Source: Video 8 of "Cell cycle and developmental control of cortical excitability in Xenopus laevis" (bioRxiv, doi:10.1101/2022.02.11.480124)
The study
The authors film filamentous actin (F-actin) at the cortex of frog oocytes, artificially activated eggs and early embryos, and measure how it behaves over time and through early development.

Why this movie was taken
It compares two embryos side by side. Both were injected with Alexa 647-conjugated UtrCH protein, a probe that binds F-actin (grayscale, brighter means more F-actin), and both were treated with nocodazole (about 3 µM), which depolymerises microtubules and is used here to prevent cytokinesis. Left: otherwise untreated. Right: also given 100 µg/ml cycloheximide, which inhibits protein synthesis, including synthesis of the cyclins needed to activate Cdk1. Frames are maximum intensity projections from a laser scanning confocal with a 10X objective; embryos are gently compressed under a coverslip. The printed clock is in min:sec and runs from 00:00 to 106:40 over 321 frames, so about 20 s per frame. Scale bar 500 µm.

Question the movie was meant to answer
How does the cortical F-actin signal behave over time in each embryo, and does it differ between the two?

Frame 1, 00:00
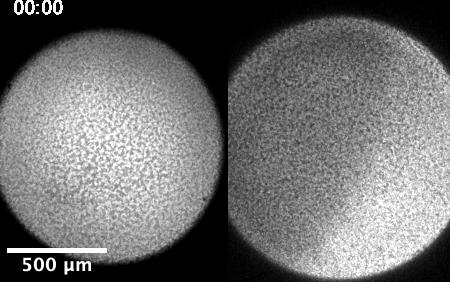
Each embryo is a single giant cell, over a millimetre across, whose plasma membrane is backed by a thin cortex of F-actin, myosin-2 and their regulators. Rho GTPases drive actin assembly there, while disassembly continually recycles the filaments. In early Xenopus embryos, newly made cyclins activate Cdk1, mitosis follows, and cyclin destruction resets the cycle roughly every half hour. This oscillator keeps running when nocodazole removes the microtubules needed to place cleavage furrows, so the cortex can be watched on an undivided surface. Cycloheximide should starve the oscillator of cyclin, testing whether changes in cortical actin depend on it.

At the start, neither embryo shows a furrow or cell boundary, and UtrCH reports F-actin across both visible surfaces. In the untreated embryo the cortex is unevenly built, with actin-rich patches and short, winding ridges roughly 10–20 µm wide separated by poorer gaps, clearest over the centre. The cycloheximide embryo has a finer, grainier texture and a broad brighter region on one side. That could be regional actin enrichment, but pigment screening, probe distribution or tilt could also produce it, and absolute brightness cannot be compared between embryos. One frame cannot reveal cell-cycle phase or whether these patterns move.

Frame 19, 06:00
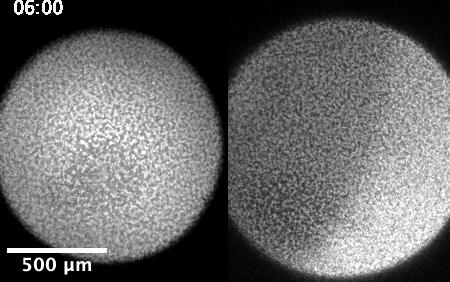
The untreated embryo's cortex is carrying travelling waves of F-actin. Any spot near the centre brightens and dims roughly every 2 minutes, with crests about 40 µm apart that move, meet and pass on; the ridges are these crests. In other work on frog embryos, Rho drives such waves by assembly and disassembly rather than by myosin moving filaments (PMC10918254). By 05:00, a zone just off the centre has lost many of its ridges, and at 06:00 this poorer zone is broader, next to a surface that still holds dense bright patches. UtrCH over the centre is falling, so disassembly probably outpaces assembly there, though contraction pulling actin aside could contribute. Six minutes cannot show whether this begins a cell-cycle-linked change.

The cycloheximide embryo also cycles its actin locally, faster, about every 90 seconds, so this rhythm does not need ongoing protein synthesis over minutes. Its pattern becomes somewhat more clumped, and one part of its dimmer side darkens by 06:00. The boundary of its brighter region stays nearly in place, which favours a fixed feature such as pigment over a travelling actin wave.

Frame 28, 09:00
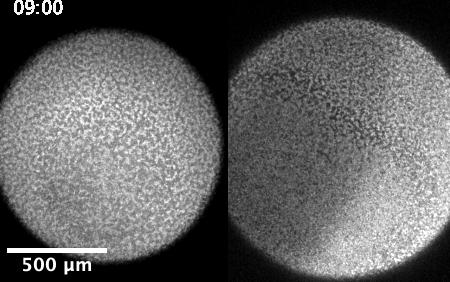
A wave of actin remodelling is crossing the cycloheximide embryo, so its darkening at 06:00 now looks like the start of a travelling front rather than a local change. A band of coarse actin clumps separated by unusually deep gaps sweeps over the surface, covering roughly 500 µm in three minutes, and leaves a finer, more even cortex behind it. The bright region's edge stays put as the band passes, which strengthens the case for a fixed feature there. Simple diffusion would be too slow over this distance, so the cytoplasm probably relays a signal or switches state at slightly staggered times. Cyclin made before the block could still support one such transition, so a single wave does not show independence from the cell cycle.

The untreated embryo shows a gentler version: its poorer, finer zone spreads while the coarse ridges retreat from the centre into an arc. Whether either wave repeats is the real test.

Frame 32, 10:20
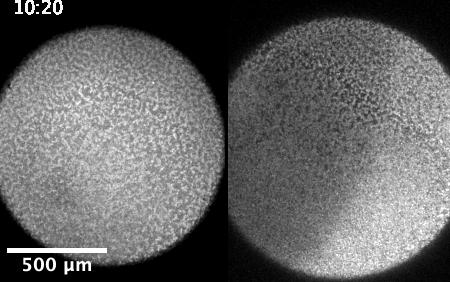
The coarse-to-fine transition is still spreading in both embryos, so each looks like one continuing front, not a second wave. In the cycloheximide embryo the band of clumped actin and deep gaps moves on by very roughly 100–150 µm, while the fine cortex behind it expands and takes over most of the bright side, leaving coarse clumps mainly near the rim. Probably, filament assembly and turnover are resetting to a more even state place by place as an upstream signal passes. Some cortex behind the band still looks mottled, so the reset is not perfectly uniform.

In the untreated embryo the ridges keep retreating from the centre, and a few short, curved ones persist where the arc was densest. Its outline also widens by about 3%, more than the other embryo's. A softening cortex could let the compressed cell flatten, but settling under the coverslip could do the same. Neither embryo has yet re-formed coarse actin across its cleared zone, so periodicity remains untested.

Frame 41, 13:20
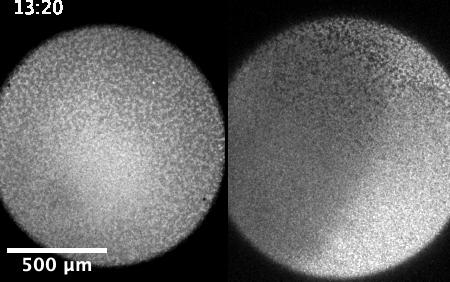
The untreated embryo's central cortex is losing its F-actin waves and settling into an even, fine layer. Its last curved ridges break into shorter, fainter pieces by about 11:20, as a smooth area appears near the centre. That area widens to several hundred µm by 13:20, leaving coarse ridges mainly toward the rim. The smoothing follows a trough of F-actin, about 15% deep, which left the centre around 08:00 and is now moving outward. Behind it UtrCH recovers as the ridges fade, making the smooth zone brighter than its surroundings. So a net loss of filaments probably comes first, then filaments build back into a mesh too fine to resolve at this magnification. A flattening cell pressing more cortex against the coverslip could add brightness, but would not by itself erase the ridges.

In the cycloheximide embryo, the clumped band advances about 200 µm toward the rim, at very roughly 65 µm per minute, so the front has slowed from its fast crossing of the centre. Fine cortex persists behind it and the bright region's edge stays fixed. Both embryos therefore make a similar transition without showing a second one, which fits cyclin already present at the start but does not prove it.

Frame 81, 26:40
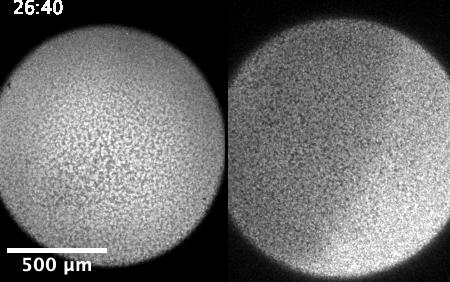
The untreated embryo's cortex has now switched both ways. Its fine actin layer reaches nearly the whole visible surface by 17:40, with local F-actin waves almost gone, then by 20:00 coarse ridges and gaps reappear in a patch about 450 µm wide near the centre. The patch widens to roughly 900 µm by 26:40, leaving fine cortex mainly near the rim; its edge advances some 45 µm per minute. The returning waves are quicker than those before the transition, recurring about every 100 seconds rather than about every 2 minutes. In other work, frog cortical actin waves weaken to a minimum midway through mitosis and their period is reset there (PMC10918254). The smooth state is therefore probably the mitotic one and this return an exit, with falling Cdk1 the leading candidate, though nothing here reports its activity.

The cycloheximide embryo's clumped band leaves at the rim by about 18:00, and its UtrCH recovers from a dip of roughly 20–25%. Waves then return almost everywhere at once, about every 85–90 seconds, without a clear front. So this embryo too passed through one trough, smoothing and recovery. It could be starting a second cycle or a lasting interphase; one recovery does not establish a rhythm.

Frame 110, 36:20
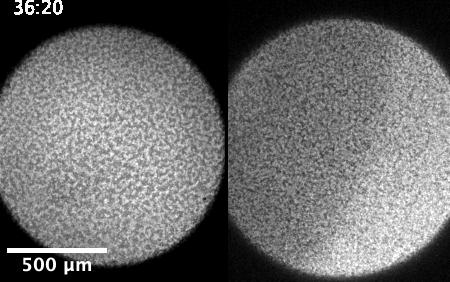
The untreated embryo completes its return to a coarse, patchy cortex and then holds that state. The ridges spread from the centre into the last fine cortex near the rim, reaching most of it by about 31:20–33:00, at a few tens of µm per minute as before. The lasting regional state is built from short-lived crests: each spot in the centre cycles about every 2 minutes, and the interval lengthens from about 115–120 seconds near 28:00 to almost 140 by 36:20. In other work, active Rho amplifies itself and the F-actin it produces helps shut it down (PMC9206115), and the period of such frog waves rises through interphase (PMC10918254). The slowing therefore fits an interphase cortex approaching its next mitosis, though no fine zone has opened, so a second cycle remains unproven.

The cycloheximide embryo keeps a finer-grained, faster mottle, cycling about every 90–97 seconds, without any front. Its contrast keeps climbing, so the cortex is not yet at a steady state. Local actin cycling continues when synthesis is blocked, and its slow drift is so far in the same direction as its neighbour's.

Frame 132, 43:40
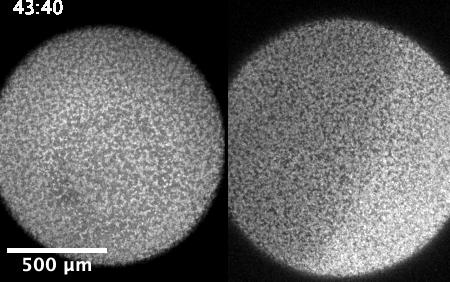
The untreated embryo is starting a second round of cortical switching. By 40:00, the coarse network breaks up near the centre into isolated actin clumps around deeper gaps. The clumps form a rough ring that reaches nearly 600 µm across by 43:40, its edge advancing some 65 µm per minute. Overall F-actin dips by about 11–13% as the ring passes, so disassembly briefly outpaces Rho-driven assembly as a signal spreads. Actin inside is not yet smooth: short, curved ridges persist, and a darker patch has opened beside the ring's inner edge. Local waves in the centre have slowed to about 150 seconds, their longest interval so far. This begins about 35 minutes after the first clearing, close to the expected cell-cycle period. Frog cortical waves are slowest just before mitotic entry in other work (PMC10918254), so a rise in Cdk1 is the likely trigger, though not measured here.

The cycloheximide embryo makes no such ring. Its mottle instead coarsens gradually across the whole surface, with contrast now at least matching its neighbour's, and its local cycle lengthens to about 100 seconds. Its missing second wave fits a need for newly made cyclin, but a delay remains possible.

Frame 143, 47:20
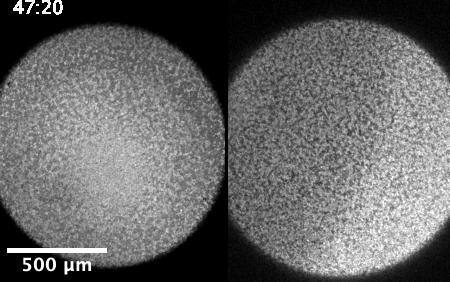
The untreated embryo is completing a second coarse-to-fine transition, so its cortical actin is now repeating a sequence. The clumped, deep-gapped zone moves outward at very roughly 80 µm per minute, reaching the rim on one side by about 46:00. Behind it, the central ridges shorten and blend. A smooth actin layer emerges there around 46:00 and spans about 300–400 µm by 47:20, while isolated clumps persist toward the rim. UtrCH is again brighter in the smooth zone, so filaments are probably built back into a finer network after the dip. The cell's outline also starts to widen, as it did during the first transition. In other work a wave of cortical relaxation accompanies M-phase entry in amphibian eggs (PMC5636809), so a softening cortex is a better explanation than settling under the coverslip. The smooth zone follows the first one by about 35 minutes and again appears about six minutes after central ridges begin to fail, so an ordered response to a recurring signal, probably Cdk1 activation, is likely.

The cycloheximide embryo keeps its shifting mottle, with neither front nor smooth zone. This strengthens the case that repetition needs new protein, probably cyclin, although local actin cycling does not.

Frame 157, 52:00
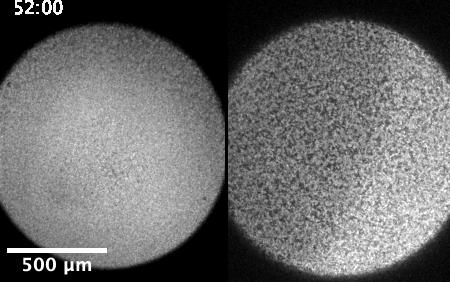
The untreated embryo finishes its second switch to a fine actin layer and is already starting to leave it. From the centre, the smooth state spreads outward at roughly 80 µm per minute, absorbing the remaining clumps until it covers nearly the whole surface by 51:20, and local waves almost vanish within it. Small dark gaps then reappear near the centre, and by 52:00 they mark a patch about 100–150 µm wide in the same region that smoothed first. The cortex there has stayed fine for only five or six minutes, and its recoarsening comes about 32 minutes after the first one. Entry and exit both starting centrally suggests that this region runs slightly ahead in the cycle. Probably, Cdk1 activates and then falls there first, letting patchy Rho-driven assembly resume. In cycling frog-egg extracts, mitotic waves spread at about 55–65 µm per minute, often from nuclei (PMC7755385), a similar pace, but no nucleus is visible here.

The cycloheximide embryo's mottle coarsens steadily, with deeper gaps, almost everywhere together. It still forms no smooth zone or front, so a merely delayed second cycle is becoming less likely.

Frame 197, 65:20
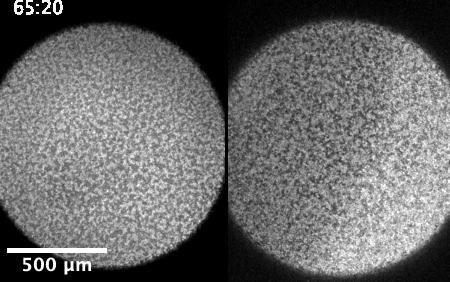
The untreated embryo completes its second return to a coarse, patchy cortex and so finishes a second full cycle. Actin ridges and gaps spread outward from the central patch, reaching nearly 400 µm across by 54:20 and roughly 700 µm by 56:20. They reach one side of the rim before the other, and the last fine layer is replaced around 63:00–65:20. The edge moves at about 60 µm per minute, somewhat faster than in the first return but slower than smoothing spreads, and without the deep-gapped clumps that precede smoothing. Exit is therefore not entry run backwards. In frog-egg extracts, the wave of mitotic exit is likewise slower than that of entry (PMC7755385). Local waves restart at about 105 seconds near the centre, reset from about 150 before the transition, and lengthen again to roughly 130 by 65:20. Probably, Cdk1 falls region by region, releasing Rho–actin cycling and restarting its interphase drift.

The cycloheximide embryo shows no reset. Its mottle keeps gaining contrast and its local cycle keeps lengthening, from about 105–115 to about 125 seconds over most of the surface. About 47 minutes after its only wave left the rim it has made neither front nor smooth zone, so the reset and the front, but not the waves themselves, appear to need new protein.

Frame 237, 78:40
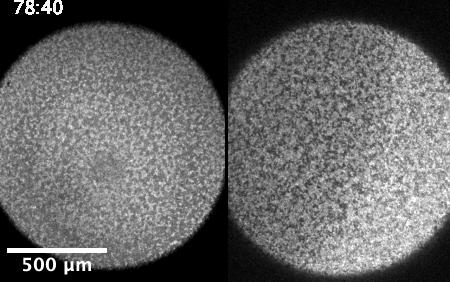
The untreated embryo enters a third round of switching, so its cortex now behaves as a sustained oscillator. The coarse network holds until about 70:00, its local waves slowed to almost 140 seconds, then gaps deepen just off the centre by 72:00–74:20. By 76:20 two actin-poor patches have opened there, and isolated clumps spread outward around them. At 78:40 one patch, about 100–150 µm wide, has become smooth. Breakup and smoothing each come roughly 33–35 minutes after the previous ones, again starting centrally, as expected if Cdk1 activation repeatedly leads there. This young smooth patch is no brighter than its surroundings. Around it UtrCH was lowest near 75:00–76:00 and is already climbing while ridges fade, so filaments build back during smoothing rather than only afterwards.

The cycloheximide embryo still makes no travelling front or smooth zone while its neighbour finishes one cycle and begins another. Its mottle coarsens further, with short arcs and a ring about 80 µm across that appears at 74:20 and is gone by 76:20. These are probably crests of its local actin waves, which now recur about every 120–145 seconds depending on region and are spaced wider than before. Excitability persists and slows further without a new cell-cycle signal.

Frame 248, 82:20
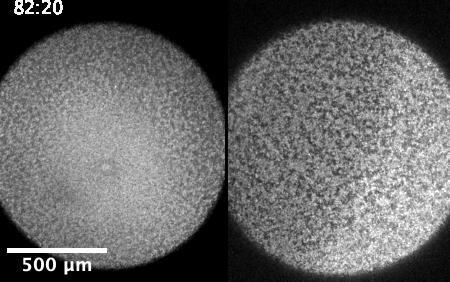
The untreated embryo's central cortex is going through its third switch to a fine actin layer. The small patch seen at 78:40 grows into a smooth zone roughly 600 µm across by 82:20, its edge advancing at about 80 µm per minute, much as in the second round, while coarse texture persists mainly toward the rim and is already softening there. UtrCH continues to brighten across most of the new zone, so filaments keep building up as the local waves die away. The first patch to smooth is an exception: it stays relatively dim, and by 80:40–81:00 a brighter spot some 40 µm wide appears inside its darker halo. This could be local recovery at the site that leads the cycle, or a structure beneath the cortex altering actin there; the frames cannot tell which.

The cycloheximide embryo's mottle keeps cycling locally, with no front or smooth zone. Its cortex remains active but not coordinated across the cell, consistent with lacking the recurring, probably Cdk1-driven, signal.

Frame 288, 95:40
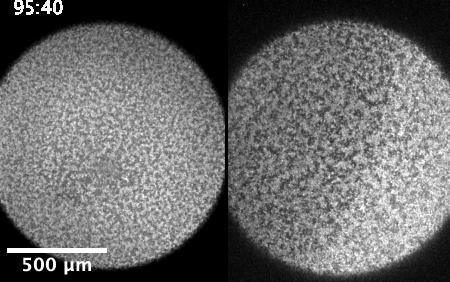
The untreated embryo completes its third fine layer, then leaves it for a coarse, patchy cortex. The smooth state covers nearly the whole surface by 84:40–86:40. By 89:00, ridges and gaps have returned to a central patch roughly 400–500 µm across, about 34 minutes after the second return reached a similar size. They reach most of the rim by 93:20–95:40, the edge moving at about 65 µm per minute, a little faster than in either earlier return. Probably, regions now pass the falling-Cdk1 threshold more nearly together, though Cdk1 is not measured. Local waves again restart faster, at about 110 seconds, and slow to about 120: a third reset.

The bright spot peaks near 86:40 and is gone by about 90:00, leaving a dim, smooth patch about 100 µm wide where ridges fail to re-form. This weakens my idea of simple recovery there and favours something local altering actin, perhaps a structure beneath the cortex or a damaged site; wounds clear actin waves around them in other frog embryos (PMC10918254).

The cycloheximide embryo again forms neither front nor smooth zone while its neighbour switches. Its mottle grows slightly coarser and its local cycle lengthens to about 125–145 seconds with no reset, so the block appears to remove the coordinated cycle while sparing local waves.

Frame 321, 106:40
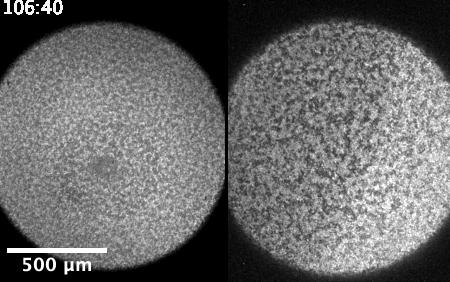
The untreated embryo's cortex holds its coarse, patchy state for several minutes, then probably begins a fourth round of switching as the recording ends. From about 103:00 the ridges shorten and lose contrast, most clearly toward the rim. By 106:40 the dim patch just off the centre, faint around 99:20–101:20, has become a distinct smooth area about 110–130 µm wide, with deeper gaps opening beside it. Two poor patches opened there at 76:20, so the timing fits another Cdk1 rise. However, this site was already abnormal, no spreading ring has formed, and local waves have slowed only to about 125–130 seconds, short of the nearly 140–150 reached before the two previous breakups. Local damage and a gradual loss of texture remain possible.

The cycloheximide embryo still cycles its coarse mottle without any front or smooth zone. Its waves recur about every 125–150 seconds, depending on region, and are stronger and more widely spaced than at any earlier time. After one early wave, it stays uncoordinated through the two later rounds its neighbour completes. Sustained switching therefore appears to need protein synthesis, probably of cyclin, while local actin waves do not. With one embryo per condition and no Cdk1 readout, that link remains an inference.

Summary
The embryo's cortex is a thin, constantly recycled F-actin layer that behaves as an excitable medium: local waves of assembly and disassembly cross it about every two minutes, probably through Rho-driven assembly and actin-dependent inhibition. In the untreated embryo, a slower coordinated cycle overlies these waves. F-actin dips by about 6–16%, coarse ridges break into deep-gapped clumps, waves nearly vanish as a fine, brighter layer spreads outward, and ridges then return, again from the centre. Smooth cortex appears centrally around 11:20–13:20, 46:00 and 78:40. It covers nearly the whole surface around 17:40, 51:20 and 84:40–86:40, and coarse actin re-emerges centrally near 20:00, 52:00 and by 89:00. The cycle lasts about 32–35 minutes, close to the early cell cycle, and no furrows form. Each time, local waves restart at roughly 100–110 seconds and slow to as much as 130–150. A fourth round may begin at 106:40.

The cycloheximide embryo makes one strong front, from about 06:00 to 18:00, leaving fine cortex behind. Waves then return almost everywhere together. For the rest of the movie they grow stronger and wider and slow from about 85 to 125–150 seconds, without another front or reset. Probably, stored cyclin supported that single transition and the oscillator then stopped in an interphase-like state.

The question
Partly. The behavioural difference is clear: cortical F-actin switches repeatedly between wavy and smooth states in the untreated embryo, but only once under cycloheximide. Frames at 13:20 show both embryos in transition. At 43:40 and 78:40 the untreated embryo begins its second and third rounds while the treated one keeps an uncoordinated mottle, as it still does at 106:40. So the repeated reset appears to need protein synthesis, whereas the local waves do not. In other frog embryos, wave period rises through interphase, is reset midway through mitosis, and amplitude is then lowest (PMC10918254), which matches the untreated embryo. The movie does not show that cyclin or Cdk1 is the missing link: neither is measured, cycloheximide blocks all synthesis, and there is one embryo per condition. Nocodazole makes intact microtubules an unlikely requirement, though their depolymerisation is not shown.

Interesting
1. The cycloheximide embryo's local waves never settle: contrast roughly triples after 18:00, the period lengthens from about 85 to 125–150 seconds, and spacing grows from about 40 to 65–75 µm. The cortex may be continuing an interphase drift that mitosis would normally reset, or losing a short-lived regulator. I am confident of the drift, unsure of its cause. Follow active Rho and F-actin under Cdk1 inhibition and under cycloheximide, and test whether added cyclin B restores the reset.

2. Entry and exit both start centrally, but only entry passes through an F-actin dip and broken, deep-gapped clumps, and it spreads faster (about 80–85 against 45–65 µm per minute). Rising and falling Cdk1 may act through different steps. I am fairly confident of the asymmetry. Image a Cdk1 sensor, active Rho and F-actin together, at higher magnification.

3. A dim, smooth patch just off the centre, where the third round began, develops a bright spot around 80:40–88:20, later lacks ridges, and is distinct at 106:40. It could mark local damage or an underlying nucleus or other structure. I am confident it is there, unsure of its identity. Image DNA and membrane markers in depth, and repeat without compression.

